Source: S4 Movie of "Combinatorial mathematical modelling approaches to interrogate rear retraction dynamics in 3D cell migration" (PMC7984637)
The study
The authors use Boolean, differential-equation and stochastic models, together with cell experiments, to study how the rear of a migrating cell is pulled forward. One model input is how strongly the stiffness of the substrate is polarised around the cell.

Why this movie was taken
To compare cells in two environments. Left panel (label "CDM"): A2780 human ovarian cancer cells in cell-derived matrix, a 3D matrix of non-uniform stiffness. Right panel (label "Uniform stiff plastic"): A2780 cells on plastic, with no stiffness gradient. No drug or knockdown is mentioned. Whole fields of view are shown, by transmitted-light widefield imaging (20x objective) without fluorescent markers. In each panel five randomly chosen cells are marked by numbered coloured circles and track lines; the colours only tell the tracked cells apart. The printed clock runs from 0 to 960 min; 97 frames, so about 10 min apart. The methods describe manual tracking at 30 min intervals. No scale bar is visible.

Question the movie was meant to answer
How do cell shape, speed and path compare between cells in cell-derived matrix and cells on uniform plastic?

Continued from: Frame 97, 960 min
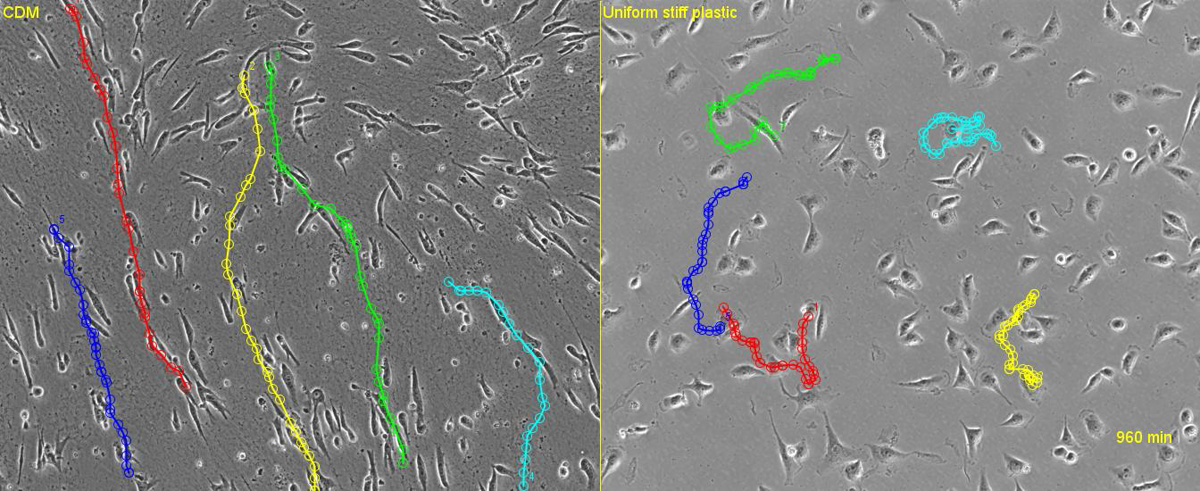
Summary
A migrating A2780 cell extends its front, holds on through adhesions, then releases and contracts its rear. In matrix, about half of the cells outlined are clearly elongated, and cell 1's tapered tip leads by 120 min while its blunter rear follows without lasting elongation. Coupling falters but recovers: cell 3 shortens against a rounded body at 450–480 min and extends past it by 570 min; cell 2's front forks at 640–660 min and one arm becomes the new axis by 700 min. Marks are placed every 30 min, but cell 2's own outline shows its rear lagging until 710 min and again until 800 min before stepping forward. Cell 4 turns repeatedly and leaves the field.

On plastic, many cells start compact, then spread into flat, multi-pointed or elongated shapes; about a fifth to a third are clearly elongated. Cell 3 holds its course past 570 min but turns by 700 min; cells 1 and 4 loop. Some cells divide on both substrates. Other work in A2780 cells implicates caveolae, RhoA and actomyosin in rear contraction, with a front–rear tension difference in stiffness gradients but not on uniform stiff substrates (PMC6863396); none is visible here.

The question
The movie answers the comparison partly. Matrix cells are more often slender and two-ended; plastic cells are more variable (300 and 960 min). Matrix paths are straighter: if scales match, net displacements are roughly 215–420 pixels (in a frame 1,200 pixels wide) against 40–150, although the paths of cells 1 and 4 are cut short at the field edge. Net distance is over 80% of path length for every matrix cell, against about 20–75% on plastic. Speed differs less consistently. Matrix cells 1–3 are clearly faster overall, but plastic cell 3 travels about as far along its path as matrix cell 5 and ends only about two-fifths as far from its start. Five cells per substrate, from one field each, is few. The cause stays open: stiffness, fibre alignment, dimensionality and ligands all differ.

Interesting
1. Matrix traffic runs both ways on one axis. Cells 1, 2, 3 and 5 travel one way and cell 4, after its first turn, roughly the opposite way (570 min); cells 2 and 3 meet oncoming spindles at 670–700 min, and by 810 min spindles drift backwards along their tracks. Fibres may set an axis without setting direction. Fairly sure of the two-way traffic, less of the cause, and cell 3's identity through the overlap is uncertain; image fibres and map local stiffness, or compare aligned matrices of uniform stiffness.

2. Matrix cells shorten against small stationary bodies, then continue past them: a spindle above cell 4 (220–300 min), cell 3 (450–570 min) and a spindle between the tracks of cells 1 and 2 (810–920 min). Rear contraction seems to persist while the front is held up, as a self-sustaining rear would predict. Sure of the shape changes, less of the mechanism; image RhoA activity, caveolin and myosin as cells meet beads placed in the matrix.

3. A forked spindle withdraws its old stalk by 920 min, then one arm by 950 min, ending across its former axis. Rear identity may therefore be reassigned by elimination of protrusions. Sure of the sequence, less of the reassignment; follow caveolin and active RhoA in forking cells, or activate RhoA optically in one arm.

